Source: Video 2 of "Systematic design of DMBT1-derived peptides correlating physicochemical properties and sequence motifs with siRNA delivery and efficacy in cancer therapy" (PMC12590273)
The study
The authors design cell-penetrating peptides based on the human protein DMBT1, mix them with siRNA to form non-covalent complexes, and test how these bind, protect and deliver siRNA in cancer cells.

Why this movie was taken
It is one of six matching movies, one per peptide; this one is peptide SREP4R. A375 human melanoma cells, transduced with a BacMam GFP early endosome marker (green), were incubated with SREP4R complexed to Alexa Fluor 555-labelled siRNA (red, 50 nM) for 30 min at 37 °C, washed and reseeded in fresh medium with 2.5% serum before imaging. Single panel: red and green merged over the transmitted-light image (phase contrast), IncuCyte, 20×. Yellow or orange means red and green overlap in the image. Stated interval 30 min, though the file holds only about 24 distinct frames; printed clock 0 h to 21 h 52 min. Field 0.79 × 0.58 mm; scale bar 200 µm.

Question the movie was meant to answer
Where is the siRNA signal relative to the cells and the early endosome marker, and does this change over about a day?

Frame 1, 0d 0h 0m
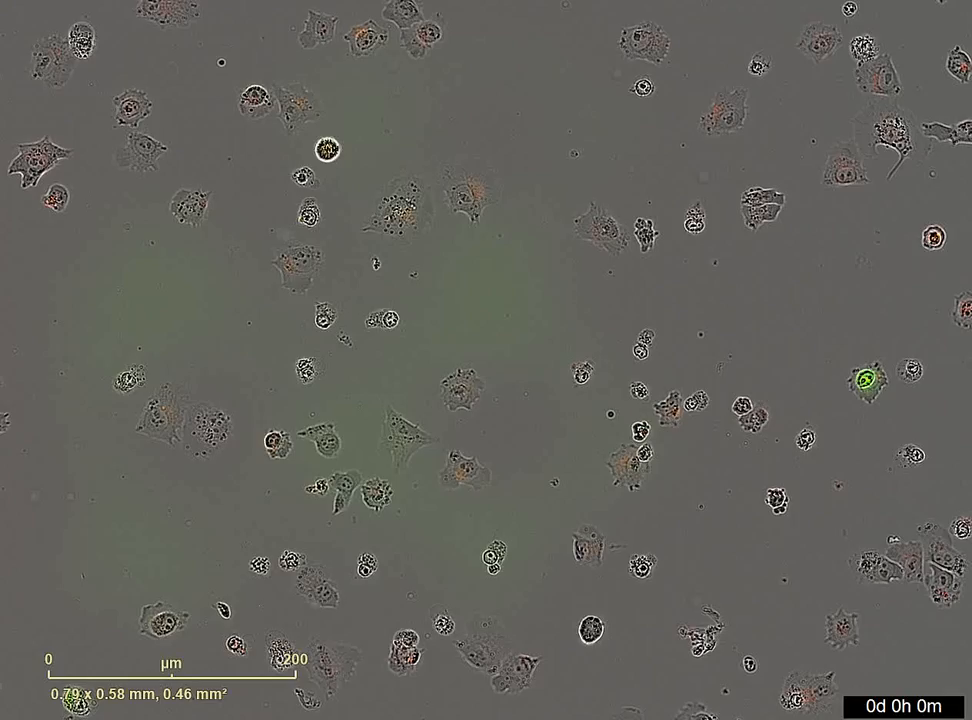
These A375 melanoma cells have taken up, or still carry, siRNA packaged with the peptide SREP4R. The cationic peptide presumably holds the anionic RNA by charge and helps it bind the cell surface. Such complexes are usually endocytosed into early endosomes, then sorted toward late endosomes and lysosomes; only RNA that escapes to the cytosol can load RISC and silence its target. The movie asks where labelled siRNA sits relative to the early endosome marker over about a day, though Alexa 555 reports the dye, not intact or active RNA.

At the start, many cells have already attached and spread, with thin, ragged lamellae. Others are small, round and blebbed or fragmented, suggesting poor attachment or death, perhaps from handling or treatment. In many spread cells, siRNA lies in patches to one side of the nucleus, consistent with uptake into perinuclear vesicles during loading, although widefield images cannot exclude complexes on the surface. Some rounded cells carry it too. The endosome marker is strong in only one spreading cell, around and over its centre rather than in resolvable puncta, and fills part of one small, rounded, granular body near a lower corner; the broad haze crosses cell-free areas, so it is background. For most cells, early endosomal co-localisation therefore cannot yet be judged.

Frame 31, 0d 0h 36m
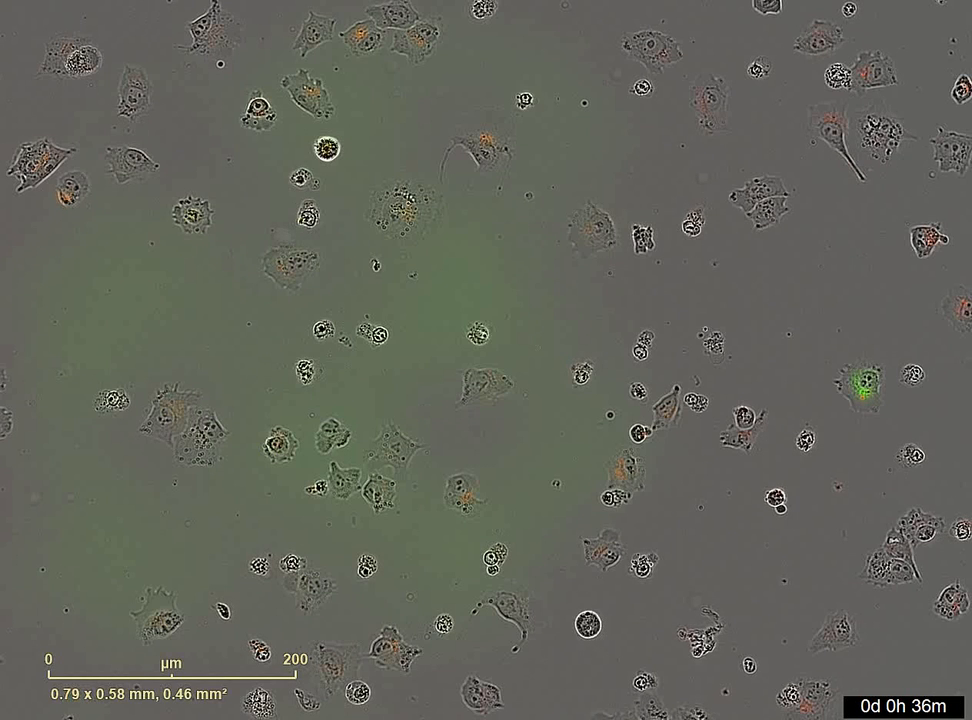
The surviving melanoma cells are re-establishing adhesion and polarity after reseeding, probably through integrin contacts and actin-driven protrusion, and they carry their siRNA with them. Several have changed shape or moved within 36 minutes: some now trail long, thin tails, and a round, siRNA-loaded cell has begun to protrude. So not every rounded cell was dying, although many of the small blebbed ones remain unchanged and probably are.

In spread cells the siRNA still sits beside the nucleus, and in several it looks more compact or brighter. Microtubule-based transport could gather endosomes there, but flattening and refocusing could also sharpen the signal. No diffuse cytosolic siRNA signal is evident, though escape of a small amount would be hard to see.

The strongly marked cell has flattened, so its endosome marker now extends through the cytoplasm around a darker nucleus. siRNA lies within or beside this marked region, making early endosomal overlap possible in this one cell. The stronger haze makes overlap elsewhere unreliable.

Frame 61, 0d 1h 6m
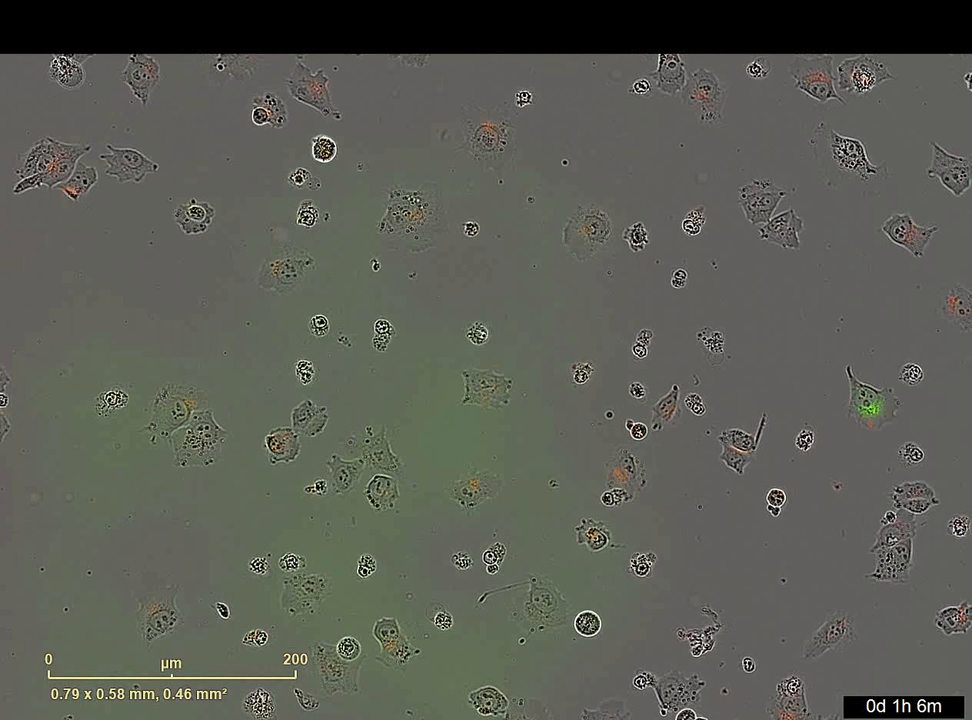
The surviving cells are still spreading and repolarising, and their siRNA stays in patches beside the nucleus as their shape changes. One cell that trailed a curved tail now has a broad, radial lamella. A formerly crescent-shaped cell has flattened and kept a single long, thin process, probably a retraction fibre still anchored to the substrate. The siRNA-loaded cell that had begun to protrude is now flat, which supports its viability. A few cells contract instead, while most small blebbed ones remain unchanged.

The marker-expressing cell has extended a long process, and its early endosome marker is now concentrated beside the nucleus, away from that process. Its siRNA lies mainly along the edge of this cluster, so overlap looks partial at most. This could mean that cargo has moved into later compartments, but widefield resolution cannot establish that. Elsewhere, apparent overlap fades in several cells where the background haze recedes, so it was not evidence of early endosomal siRNA.

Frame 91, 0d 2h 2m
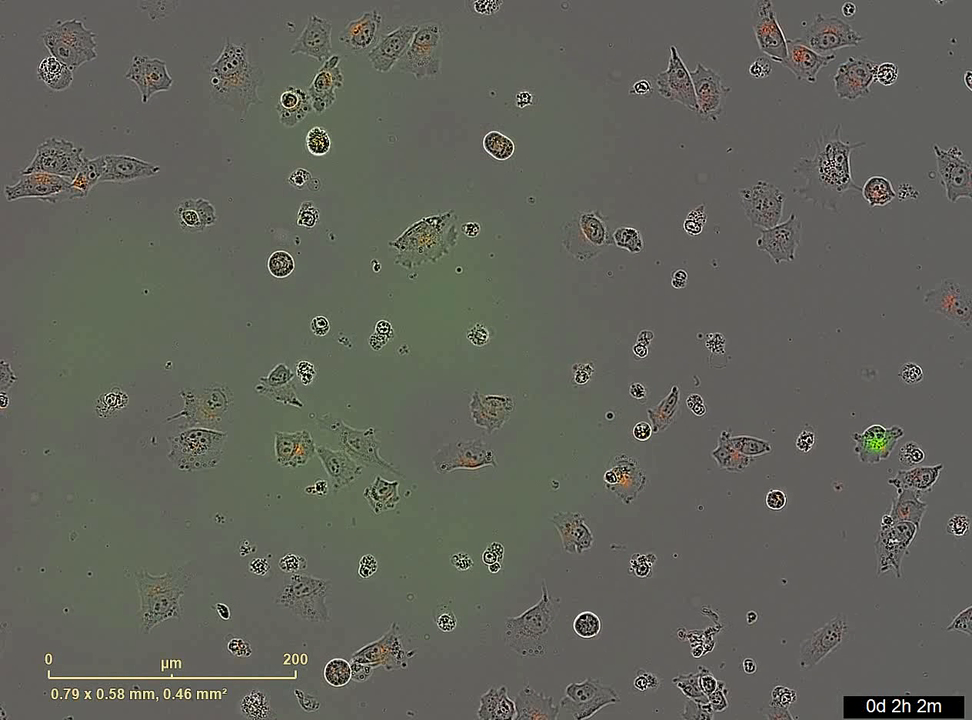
The attached melanoma cells have moved from spreading into active migration, carrying their siRNA with them. One cell travelled roughly 25 µm and became crescent-shaped, with its siRNA now gathered on the trailing side of the nucleus. A previously rounded, siRNA-loaded cell has flattened and shows a compact perinuclear patch, consistent with cargo held in vesicles near the microtubule-organising centre. The cell with the long, thin process has withdrawn it, as expected once a rear attachment releases.

Other flat cells have done the opposite: at least two siRNA-carrying cells have rounded into smooth, refractile bodies. Mitotic rounding or loss of adhesion could explain this; only division, respreading or blebbing would distinguish them. The small blebbed cells mostly stay put, further evidence that they are dead.

The marker-expressing cell has retracted its process and contracted, concentrating the early endosome marker over its centre. Its siRNA now overlaps this thicker region, so colocalisation is harder to judge, and no endosomal escape is evident.

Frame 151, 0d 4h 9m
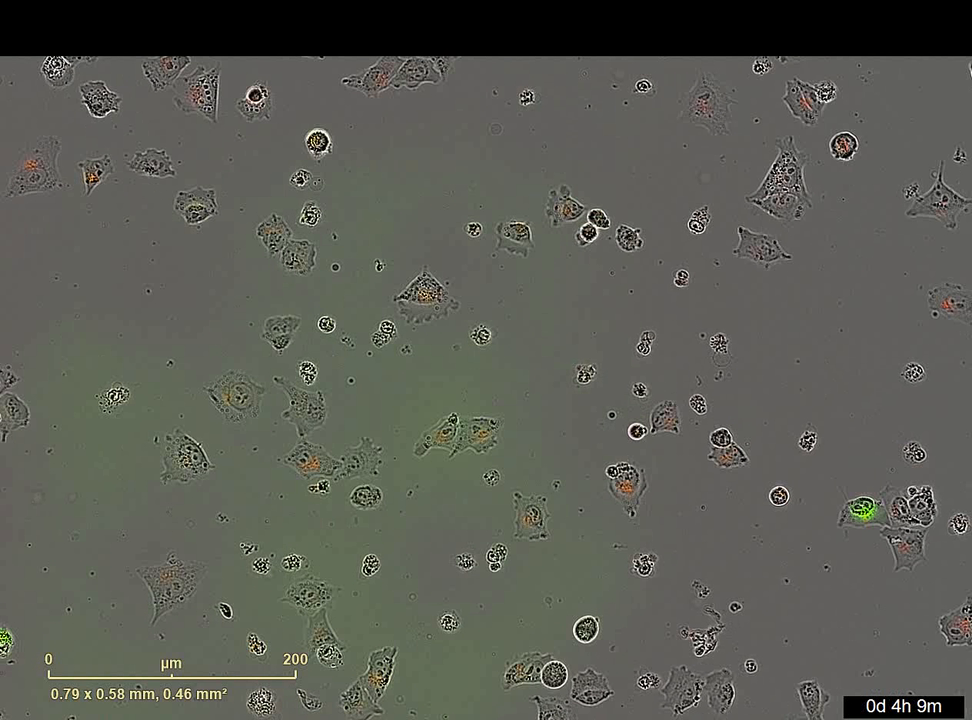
Some melanoma cells are dividing, which largely settles the earlier question about smooth rounding: for at least two of these cells it was mitotic. An oval refractile cell gave way by 3 h 20 min to three flattening bodies, siRNA clear in two, and two separate cells now lie there, each with an siRNA patch. Multipolar division with incomplete cytokinesis is possible, or two bodies simply overlap. A second round cell has given way to an adjacent respread pair, and a siRNA-bearing cell that rounded up now appears as two small, touching round bodies, probably just after cytokinesis. Vesicles usually partition between daughters, so division should dilute siRNA per cell even without degradation. Other smooth cells have stayed round for two hours, so mitotic delay or failing adhesion remains possible there.

The marker-expressing cell migrated about 60 µm and joined a cluster, with its early endosome marker again juxtanuclear and partly overlapping siRNA. A marked body, rounded and granular, lies at the field edge; it resembles the one near that corner at 0 h, so it may be a poorly attached or dying cell. Elsewhere siRNA remains perinuclear, with no visible diffuse release.

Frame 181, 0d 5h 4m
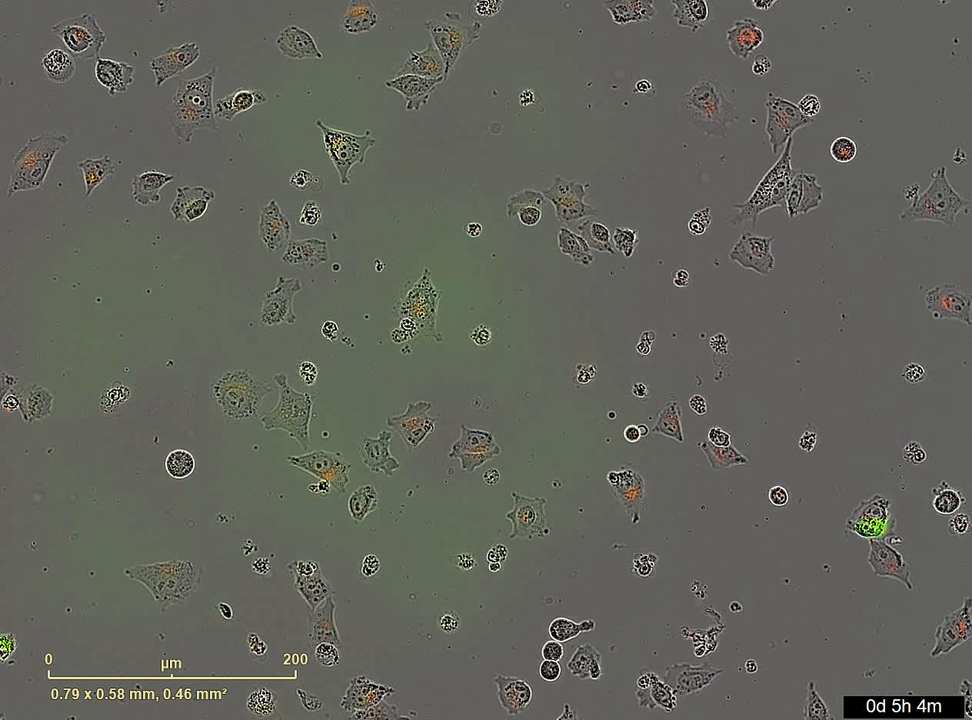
The melanoma cells are still cycling and migrating, so division is now spreading the delivered siRNA through the population. The two small touching bodies have flattened into separate adjacent cells, confirming that they were daughters; siRNA is clear in only one, so sharing may be uneven. Another smooth round cell appears to have become a touching pair, while its neighbour has a blunt protrusion that could be respreading or blebbing. A flat cell has newly rounded up, possibly entering mitosis. In contrast, one long-rounded siRNA carrier has respread as a single multipolar cell with scattered puncta, so its rounding was reversible.

The siRNA signal outside the haze has roughly doubled since 0 h and is now on a plateau. Little new complex should remain after washing, so vesicle coalescence, better focus on flatter cells, or dye brightening as complexes unpack are likelier; labelled siRNA dequenches this way in late endosomes when lipid nanoparticles carry it (PMC12217163).

The marker-expressing cell's early endosome signal is now packed to one side of a nucleus, with a little siRNA apparently overlapping, although a neighbour may lie over it. siRNA remains vesicle-like elsewhere, with no visible cytosolic release.

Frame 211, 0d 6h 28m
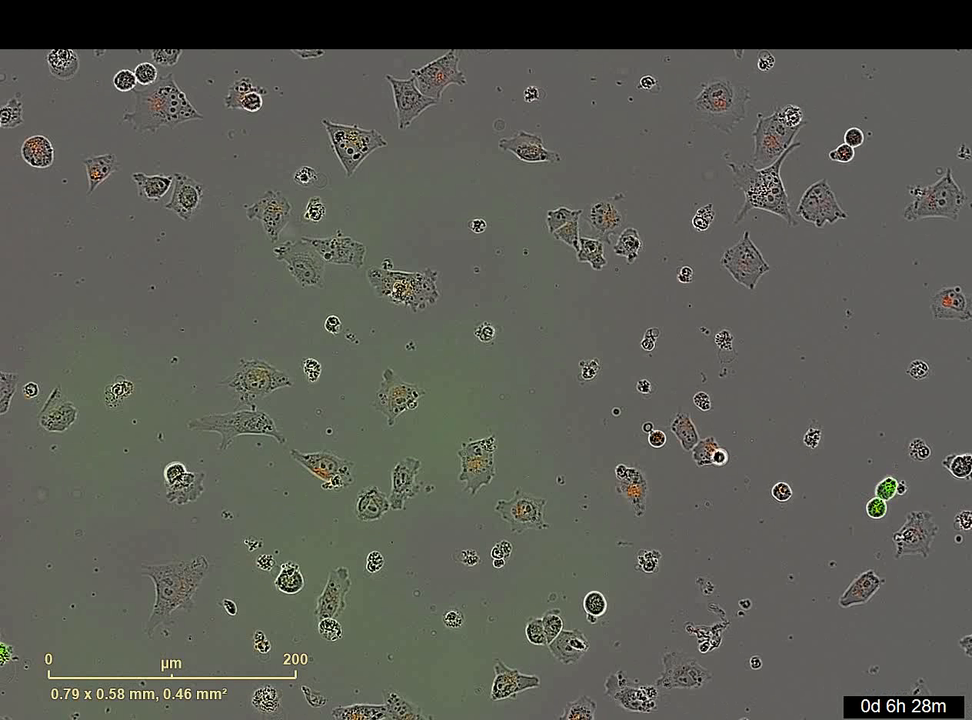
The early endosome marker-expressing cell has now divided: within 84 minutes, two small round daughters replace it, both strongly marked. Endosomes, or residual marker protein, have therefore reached both. Neither shows clear siRNA, although rounding stacks vesicles and makes overlap hard to judge. Two unmarked flat cells now lie nearby where only one was distinct, so the nucleus and siRNA I assigned to the marked cell at 5 h probably belonged to a neighbour lying against it.

Division continues elsewhere. A long-rounded cell has become a touching pair with siRNA in both daughters, so cargo can be shared as well as lost from one side. A flat siRNA carrier has rounded up, probably entering mitosis, with its signal spread through the cell body. The cell with the blunt protrusion is nearly spherical again, arguing against sustained respreading. Spread cells keep juxtanuclear patches, consistent with continued vesicular retention; no cytosolic release is visible.

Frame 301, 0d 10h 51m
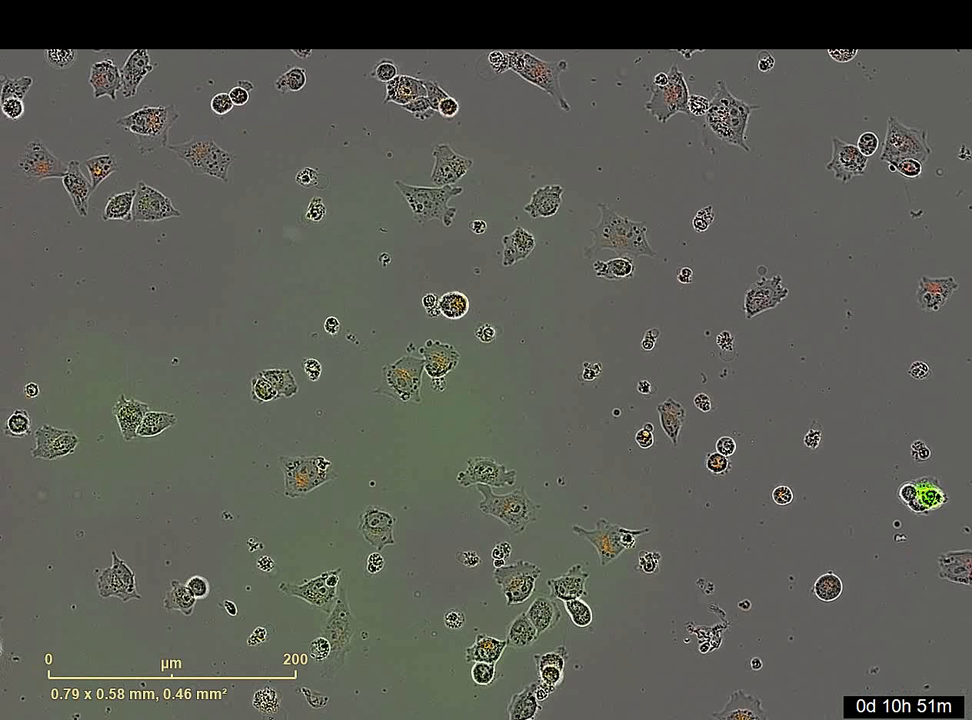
The melanoma cells keep cycling, so delivered siRNA is being divided among progeny while staying vesicular. The siRNA carrier that rounded up by 6 h 28 min became a touching pair, and its daughters have respread, confirming mitosis; siRNA is clearer in one. Another flat carrier became two small round bodies, then an adherent pair within about three hours. Near the marked cells, a migrating cell has just become a large sphere with siRNA puncta scattered through it, probably because interphase juxtanuclear clustering is lost at mitotic entry.

Not all rounding resolves. One carrier has stayed spherical for nearly three hours, suggesting mitotic delay or failed adhesion, and some small carriers, including a budded one with a concentrated siRNA spot, have not respread and are probably dying.

The marked daughters stayed together and one flattened first. Early endosome marker now fills one spread region beside an unmarked round cell, perhaps a neighbour, so the daughters' fates are unclear. This region looks more mixed with siRNA signal than either daughter did at 6 h 28 min, but mainly along bright, thick margins where cells pile up, so true overlap cannot be separated from stacking. No diffuse cytosolic release is visible.

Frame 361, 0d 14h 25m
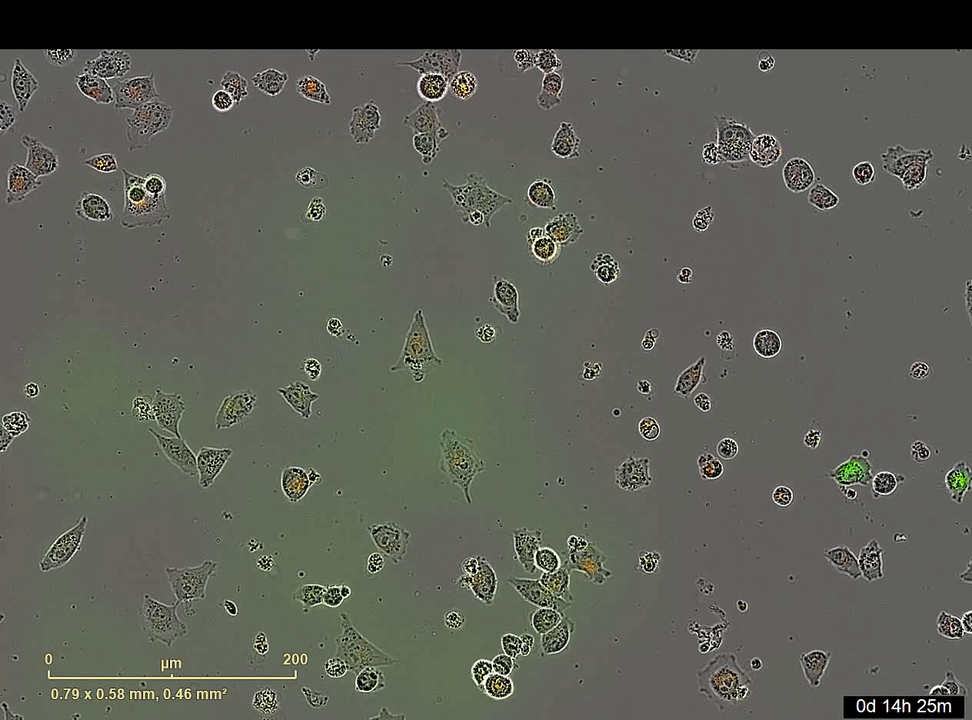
The melanoma cells keep dividing and dispersing, and the marker-expressing line shows this best. Two strongly marked, spread cells now lie roughly 85 µm apart, so both daughters probably survived, kept the early endosome marker and migrated away from each other, which suggests that the single marked region at 10 h 51 min was the pair overlapping. Neither shows convincing siRNA.

The large sphere with scattered siRNA puncta has given way to two flattened neighbours, supporting my reading of mitosis. Near the upper right, two touching pairs of small round bodies appeared in between; one pair is respreading together, as daughters do, while the other could be daughters or small round carriers already nearby. A flat, migrating cell has meanwhile rounded into a large sphere, probably entering mitosis.

The siRNA signal outside the haze has fallen to about half its 10 h 51 min level. Two small round carriers that barely move keep theirs, so photobleaching is an unlikely cause. Division can push patches below detection, while degradation, dye loss, export or carriers leaving the field could add to the fall. In spread cells siRNA remains in discrete juxtanuclear patches, with no visible cytosolic release.

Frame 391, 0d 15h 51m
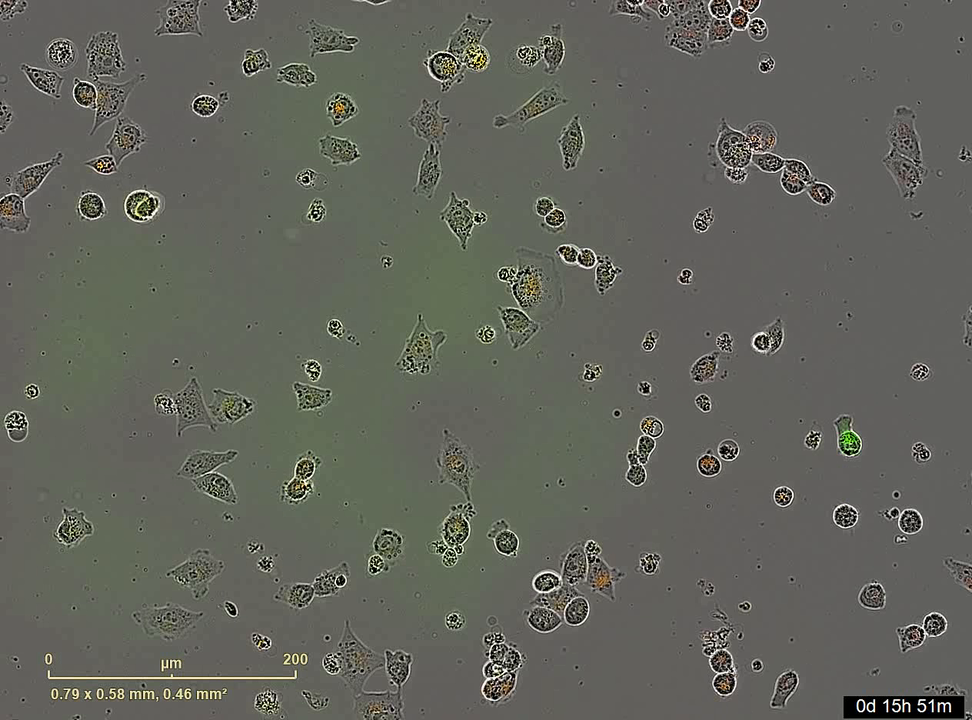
The melanoma cells are passing through a busy round of division, and siRNA reaches both daughters in several cases. An oval carrier has become a touching pair with ragged, respreading edges, and a broad flat carrier near the lower edge has been replaced by two round bodies. Rounding and cytokinesis probably fit within these 86 minutes, with each daughter inheriting siRNA vesicles. The large sphere I suspected was entering mitosis has given way to a smaller round cell beside a flatter one, which supports that reading.

The tailed cell near the centre barely moves, but the haze over it has receded and its juxtanuclear siRNA now lacks obvious marker overlap, so the earlier apparent overlap was probably background. One strongly marked cell has contracted into a round body with a faint flat extension, without resolvable siRNA overlap; its sister is no longer seen at the field edge and may have migrated out. No diffuse cytosolic release is evident.

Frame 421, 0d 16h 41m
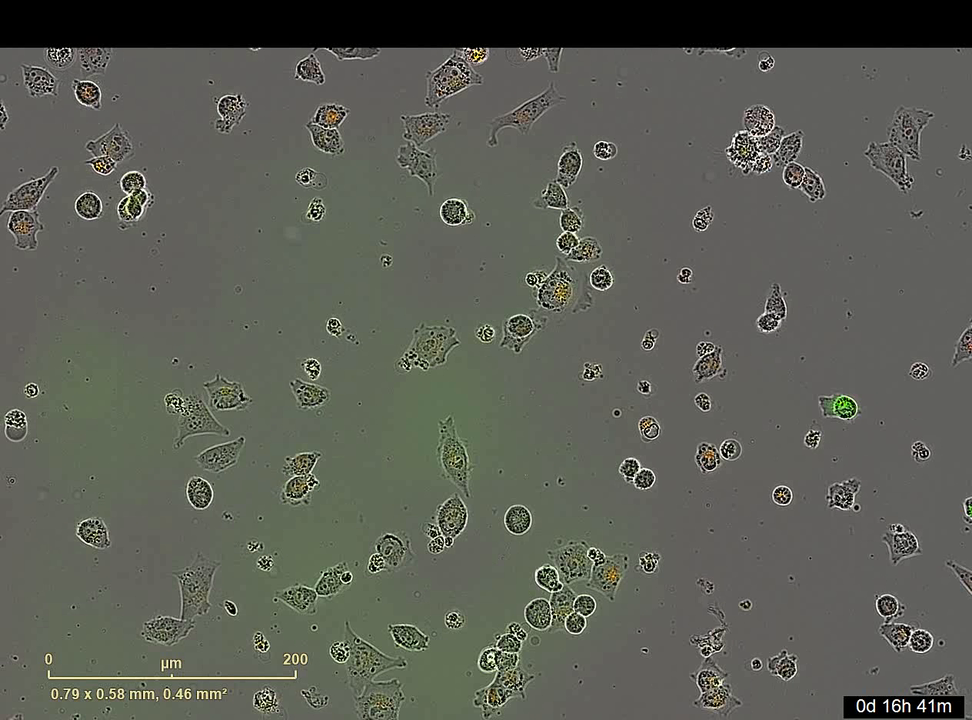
The melanoma cells are completing one set of divisions while others start, and the siRNA stays in vesicle-like patches throughout. Both carrier pairs that were round or ragged at 15 h 51 min have flattened, with siRNA visible in both members, so daughters re-adhere within about 50 minutes and keep inherited cargo. A large sphere in the lower cluster has become a touching pair, consistent with cytokinesis; one at the left is now a clump of two or three rounded bodies, perhaps a division with a neighbour on top. At least two flatter cells have rounded into smooth spheres, probably entering mitosis, while one small carrier stays round and stationary, more like arrest or death.

A second strongly marked cell has reappeared at the field edge, supporting my guess that the sister had migrated out. The other has moved roughly 30 µm, still rounded with a flat, marked extension and no resolvable siRNA overlap, so it is alive and motile. siRNA patches now carry more marker-channel signal than in the first hours, even outside the haze. Stationary round carriers show the same gain, so autofluorescence or display scaling explains it better than cargo entering early endosomes. No cytosolic release is visible.

